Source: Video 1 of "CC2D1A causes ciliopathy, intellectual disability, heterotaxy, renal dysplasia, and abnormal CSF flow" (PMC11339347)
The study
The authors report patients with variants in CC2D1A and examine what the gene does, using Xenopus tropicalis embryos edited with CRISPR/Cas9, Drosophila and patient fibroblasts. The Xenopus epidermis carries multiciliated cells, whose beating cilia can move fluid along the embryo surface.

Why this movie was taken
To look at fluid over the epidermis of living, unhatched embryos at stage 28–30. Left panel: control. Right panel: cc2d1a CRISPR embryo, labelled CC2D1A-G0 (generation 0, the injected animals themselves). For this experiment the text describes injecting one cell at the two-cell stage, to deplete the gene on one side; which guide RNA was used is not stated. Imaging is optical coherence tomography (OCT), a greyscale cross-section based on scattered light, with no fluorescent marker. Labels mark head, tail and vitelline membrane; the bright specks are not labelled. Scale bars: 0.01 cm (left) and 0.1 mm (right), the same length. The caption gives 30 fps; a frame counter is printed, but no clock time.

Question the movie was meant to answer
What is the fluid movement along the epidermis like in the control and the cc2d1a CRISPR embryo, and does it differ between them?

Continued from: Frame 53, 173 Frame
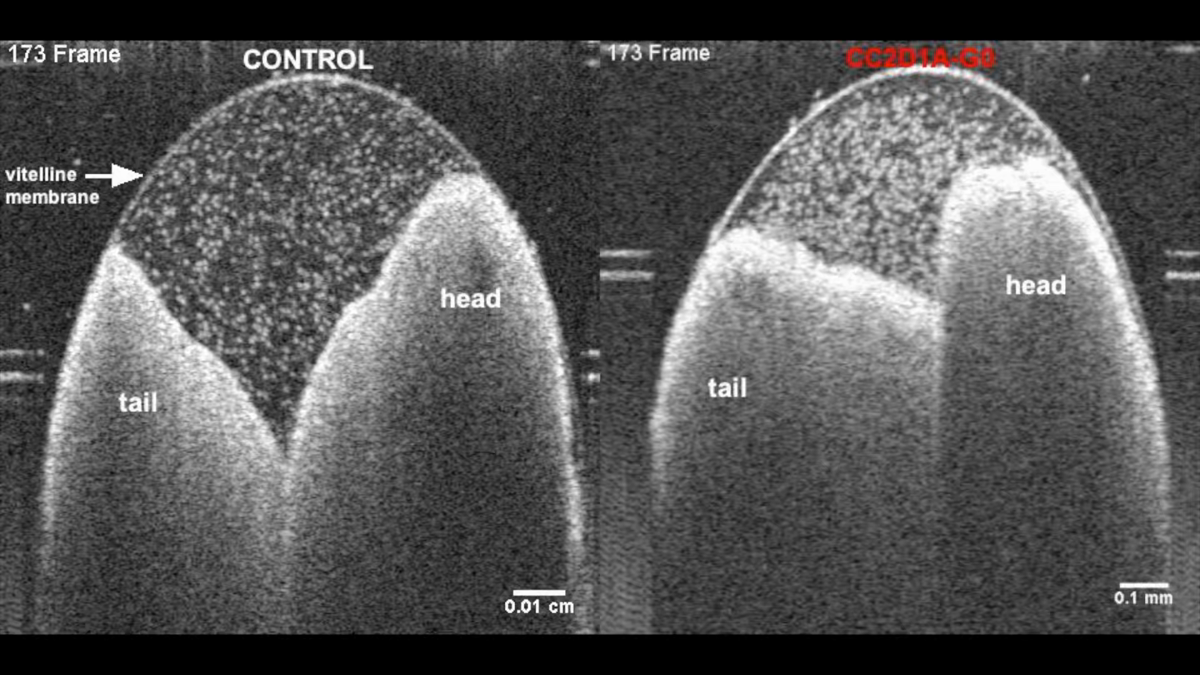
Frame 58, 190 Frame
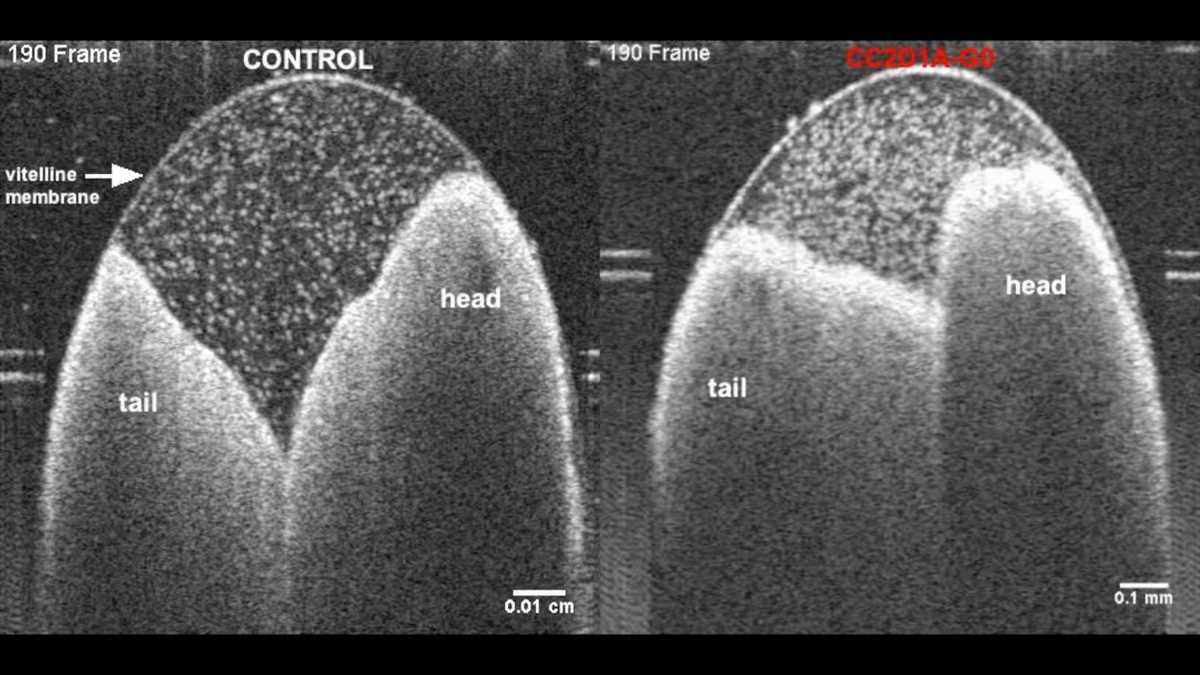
The control's epidermis sustains the same circulation, about 200 µm/s along the tail skin and nearly 60 µm/s in the return stream, with no sign of slowing. One bright particle or small clump appears some 30 µm beneath the membrane near its apex and shifts only a few micrometres by the next view, while deeper particles move faster. Flow toward the head at that depth is only about 30 µm/s, falling further toward the membrane, so the particle is simply carried in slow fluid beside a still wall; it need not be stuck. This gradient shows the membrane acting as a brake on a current generated elsewhere, most likely at the skin.

The CRISPR embryo's particles keep their places beneath the apex and over the head, moving about 1 µm/s, and its sparse margin persists. Above the mid-tail skin the slow outward drift continues at about 9 µm/s. Weaker ciliary drive is the leading explanation for so large a difference, but stiffer or more viscous fluid would also suppress movement.

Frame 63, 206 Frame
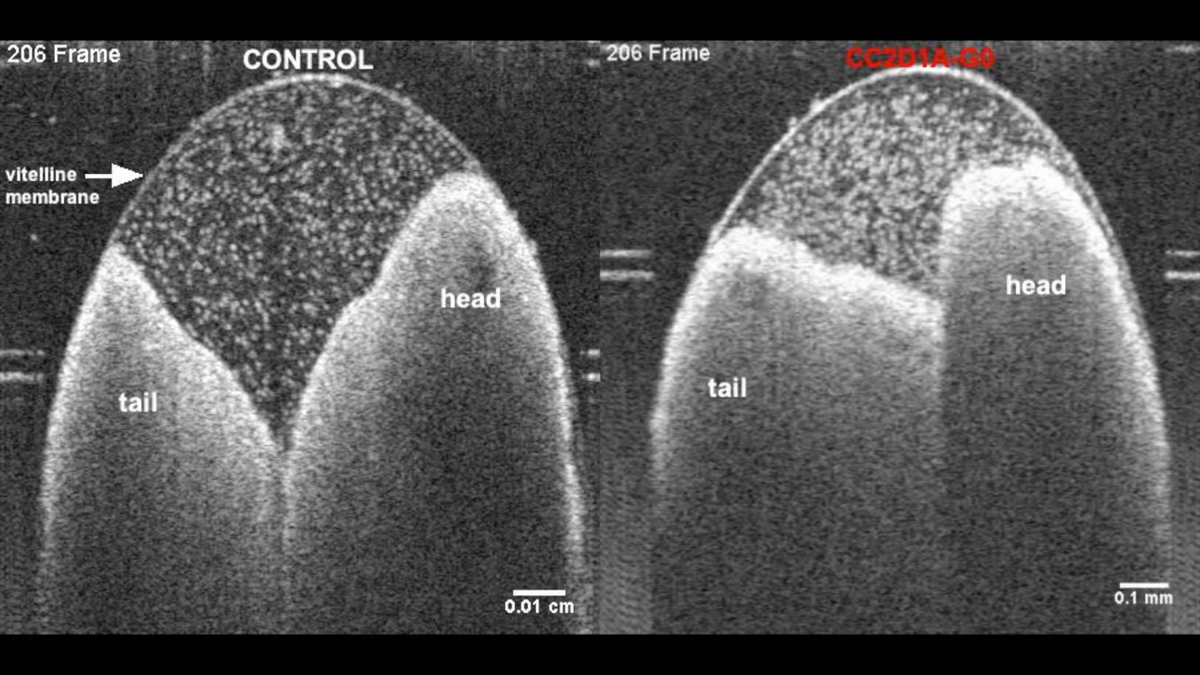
The control's return stream now carries a visible passenger. A clump larger than its neighbours comes into view about 110 µm beneath the membrane and moves toward the head from the time it can be recognised, by roughly 25 µm in 10 counted frames. That is about 80 µm/s, uncertain because its outline is still changing, and close to the 65–75 µm/s of the small particles at the same depth. It is therefore carried by the general tail-to-head return rather than lingering in a slow centre. It also brightens, so it is probably entering the optical section more fully. Around it the loop continues as before, about 190 µm/s along the tail skin.

The earlier bright particle near the apex was shallower and in slower fluid, so it is probably a different object.

The CRISPR embryo's particles stay in place around the head and apex, the sparse margin is intact, and the mid-tail drift remains about 9 µm/s.

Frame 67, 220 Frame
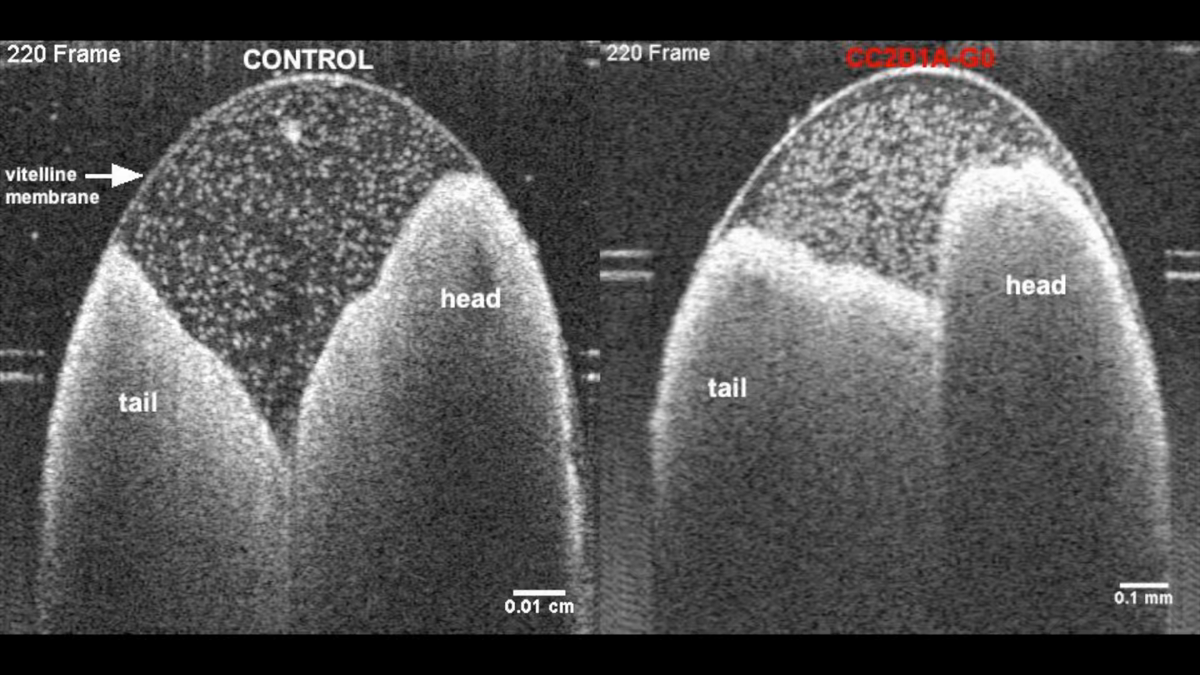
The control's large clump rides the tail-to-head return beneath the membrane in step with the small particles around it. It covers about 30 µm in 14 counted frames, or 60–70 µm/s if 30 fps is real time, while the pattern of neighbouring particles moves at about 60 µm/s in the same direction. Agreement between objects of different size means that the bulk fluid moves, not just the clump. The clump also rises about 10 µm toward the membrane, following the flow that comes off the tail side and curves over toward the head. Below it the head-to-tail stream along the two skins continues, so the clump marks the return limb of the same loop. It brightens further, so it is probably still moving into the optical section.

The CRISPR embryo needs no such clump for comparison: its ordinary particles stay recognisable and shift by only about 2 µm/s at the apex and 7 µm/s above the mid-tail skin. Its fluid is therefore slower by an order of magnitude or more.

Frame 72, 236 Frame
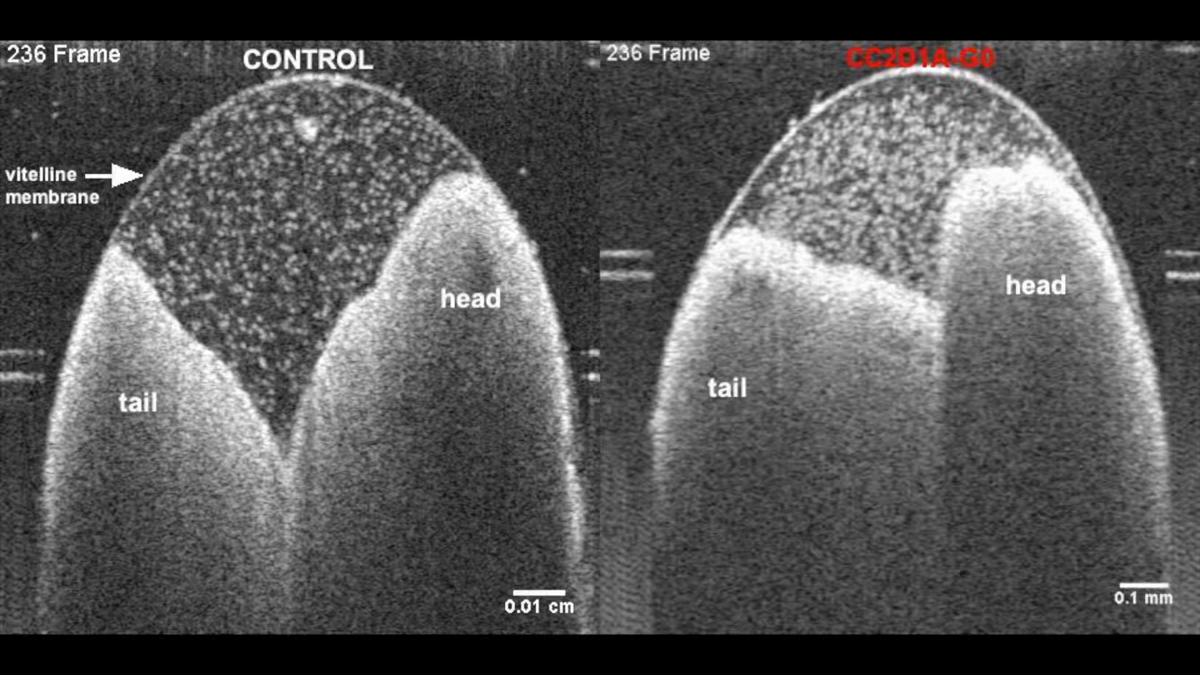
The control's epidermis keeps driving the loop. Beneath the membrane the large clump advances toward the head in every view, about 30 µm in 16 counted frames or just under 60 µm/s, with the fluid around it moving at about 53 µm/s. It rises several micrometres as it goes, still following the curve of the return stream. Fluid continues outward along the tail skin at about 210 µm/s and down into the cleft base at about 140 µm/s. In a pocket this small, viscosity should stop fluid within roughly a tenth of a second once the push ends, so leftover motion from an earlier body twitch cannot explain it and steadily beating cilia fit best.

The CRISPR embryo's particles stay in place at the apex and around the head, its sparse margin persists, and fluid above the mid-tail skin drifts outward at about 7 µm/s. The same viscous damping applies there, so even this slow drift must be driven by something continuing, perhaps a few working cilia.

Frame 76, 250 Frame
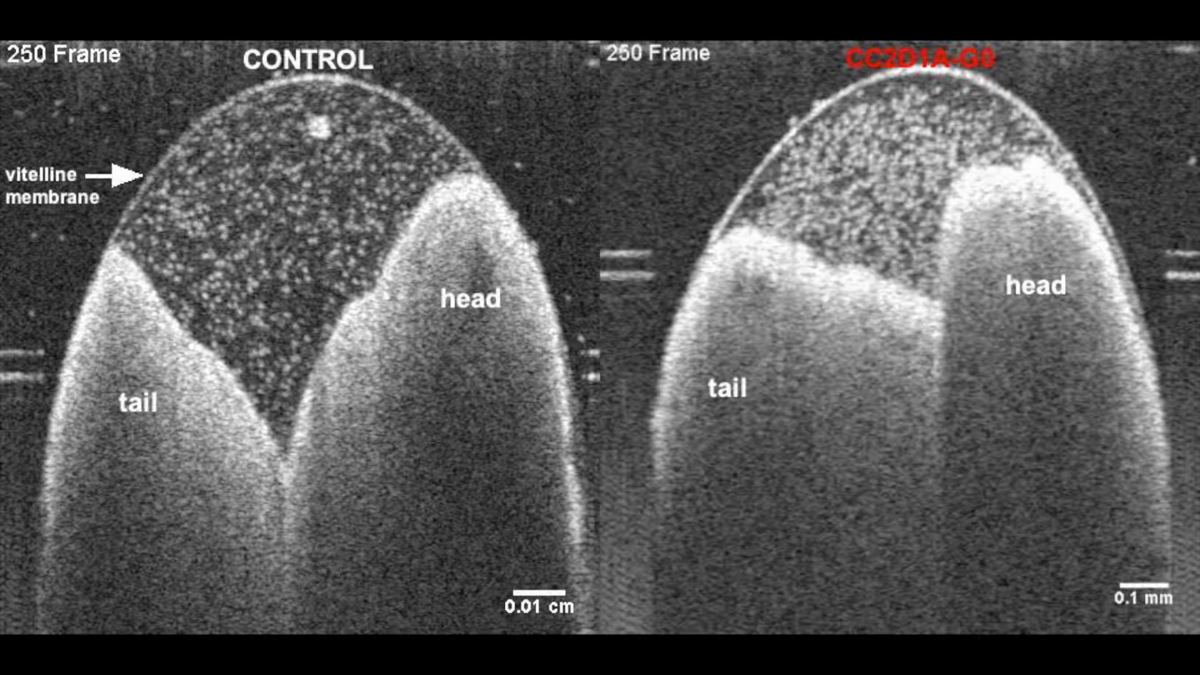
The control's epidermis drives fluid at a steady rate: the clump advances toward the head in every view, about 23 µm in 14 counted frames or just over 50 µm/s, and the surrounding particles keep pace at about 57 µm/s. Around the clump the small particles are not shuffled at random; their pattern shifts together toward the head and stays recognisable from view to view, so flow in this part of the pocket lies largely within the section. Only beside the tail skin, at about 210 µm/s, do they move too far between views to follow by eye. The clump's outline becomes more compact, perhaps because it turns in the sheared flow or shifts slightly through the section.

The CRISPR embryo's particles hold position beneath the apex and over the head at about 2 µm/s, the sparse margin is intact, and the slow drift off the mid-tail skin is about 8–9 µm/s. That fits severely weakened ciliary drive, although the fluid alone does not show what failed.

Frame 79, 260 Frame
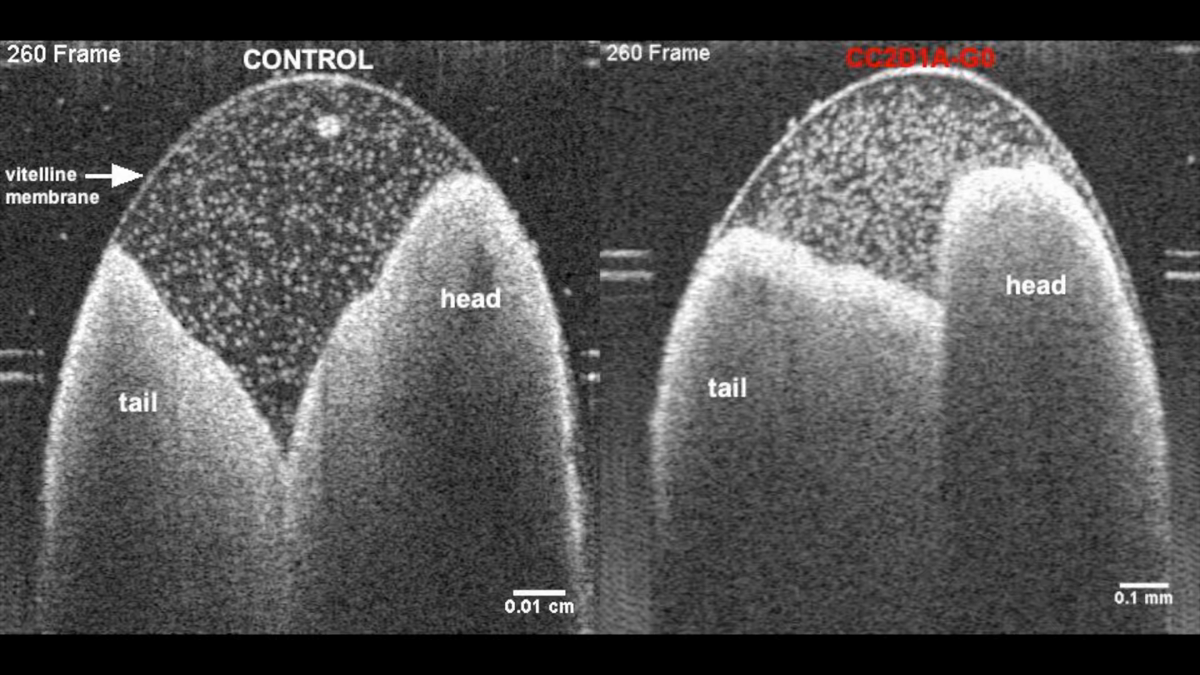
The control's epidermis is still driving the tail-to-head return beneath the membrane at a steady rate. The clump advances in every view, about 18 µm in 10 counted frames or some 55 µm/s, the same as the fluid around it, and has now passed under the membrane's apex at almost constant depth. The smaller particles show where this stream goes next: over the head crown it slows, then turns down along the head skin into the cleft. The clump has not yet reached that turn.

The clump ends rounder, with a darker centre, so it may be several particles stuck together. With the fluid slowed at the membrane, the shear would turn it by no more than several degrees in this interval, so a small shift through the section explains its changing outline better.

The CRISPR embryo's whole particle pattern shifts slightly sideways, including particles beside the head, as a moving section would cause. Apart from that the particles keep their arrangement and the sparse margin persists, so brisk flow remains absent.

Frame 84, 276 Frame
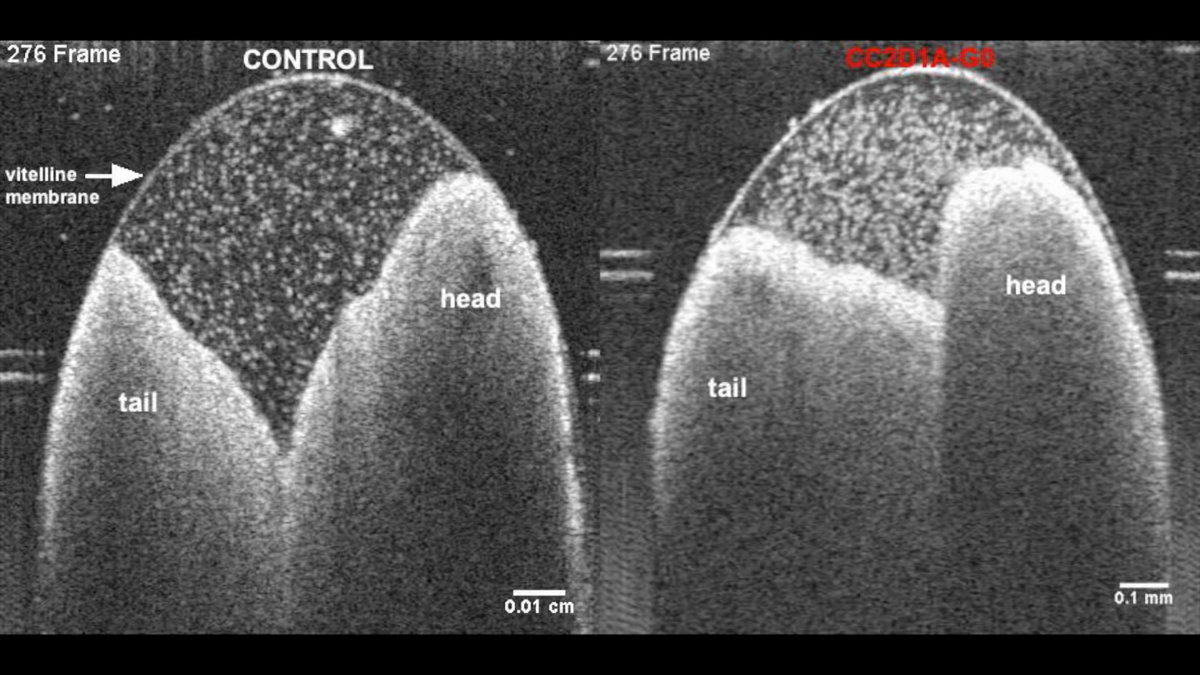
The control's epidermis still sustains the loop. The clump advances toward the head in each view, about 21 µm in 16 counted frames or some 40 µm/s, a little less than before, but the small particles around it still move at about 53 µm/s. The pump has therefore not slowed; the apparent lag lies within the error of locating a changing clump. It keeps its depth although the membrane curves down ahead of it. Closer to the head skin the fluid is already descending into the cleft at about 100 µm/s, so the loop closes within this section even though the clump is not yet in that limb.

The clump looks smaller and less regular by the end, with its dark centre gone, perhaps from a small change of orientation or position in the section.

The CRISPR embryo's particles remain in place at the apex and over the head, with the sparse margin intact and a slow drift of about 8 µm/s off the mid-tail skin.

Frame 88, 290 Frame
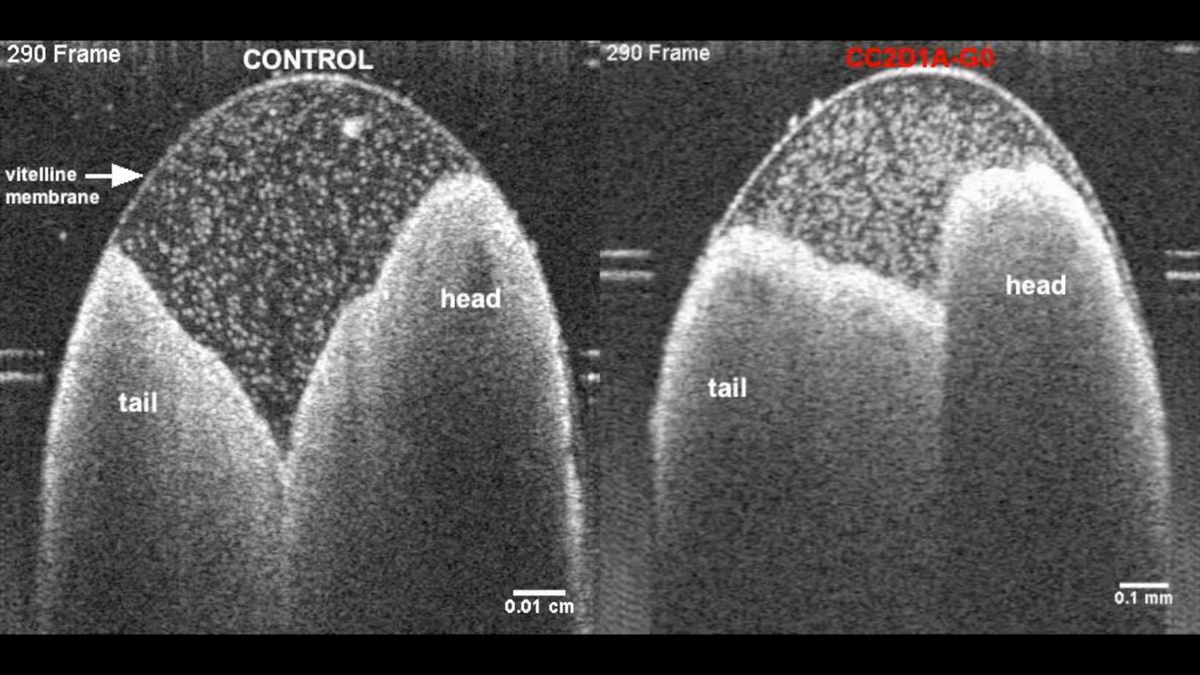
The control's epidermis drives an unbroken tail-to-head return beneath the membrane. The clump advances in each view, about 22 µm in 14 counted frames or some 50 µm/s, matching the 54 µm/s of its neighbours. Since it came into view it has covered roughly 145–170 µm without a pause or reversal. Xenopus epidermal cilia beat about 22 times a second at a slightly later stage (PMC8233316), and the summed, unsynchronised beats of many cells would give such smooth transport.

The clump is bright again, so a change of orientation or small section wobble explains its earlier dimming. It ends at most a few micrometres deeper, still short of the point where the surrounding fluid turns down the head skin.

The CRISPR embryo's particles remain in place around the head and apex with a sparse tail-side margin, and only the fluid above the mid-tail skin creeps, at about 8 µm/s. Many of the head-side particles can be recognised from the start of the movie, almost ten seconds earlier at 30 fps, so no substantial current has passed through there in any direction.

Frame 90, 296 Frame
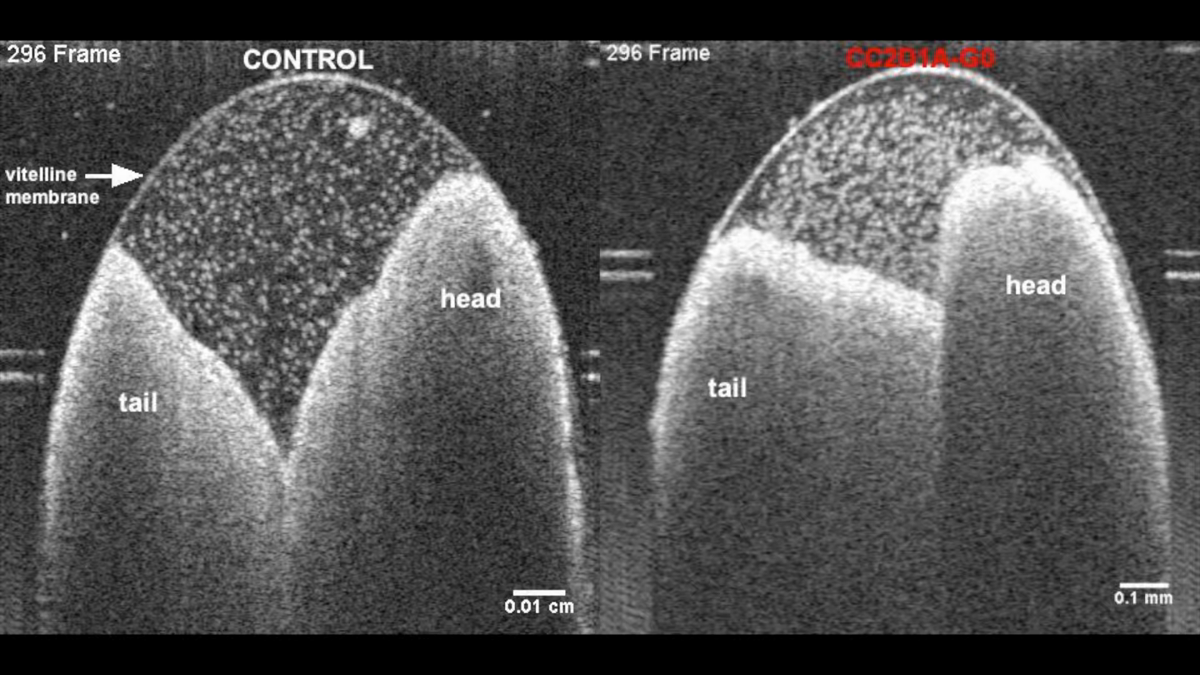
The control's epidermis is still driving the loop at the end: the clump again moves from the tail side toward the head, by about 13 µm in six counted frames, or 60 µm/s, with the fluid around it at the same speed. Its depth is unchanged, so it has not yet entered the turn toward the head skin, where the small particles are already descending.

Fluid near the skin moves faster than this return. Beside the tail skin it reaches about 190 µm/s, roughly three times the speed beneath the membrane. That is the pattern expected when cilia drive the fluid along the skin and the return spreads across the wider pocket, although the layer at the cilia themselves is not resolved.

The CRISPR embryo's whole pattern makes another small sideways shift that includes particles beside the head, as a moving section would cause. Apart from this the particles remain where they were, with the sparse margin intact. Its current is far weaker than the control's, though why the drive is weak is not shown.

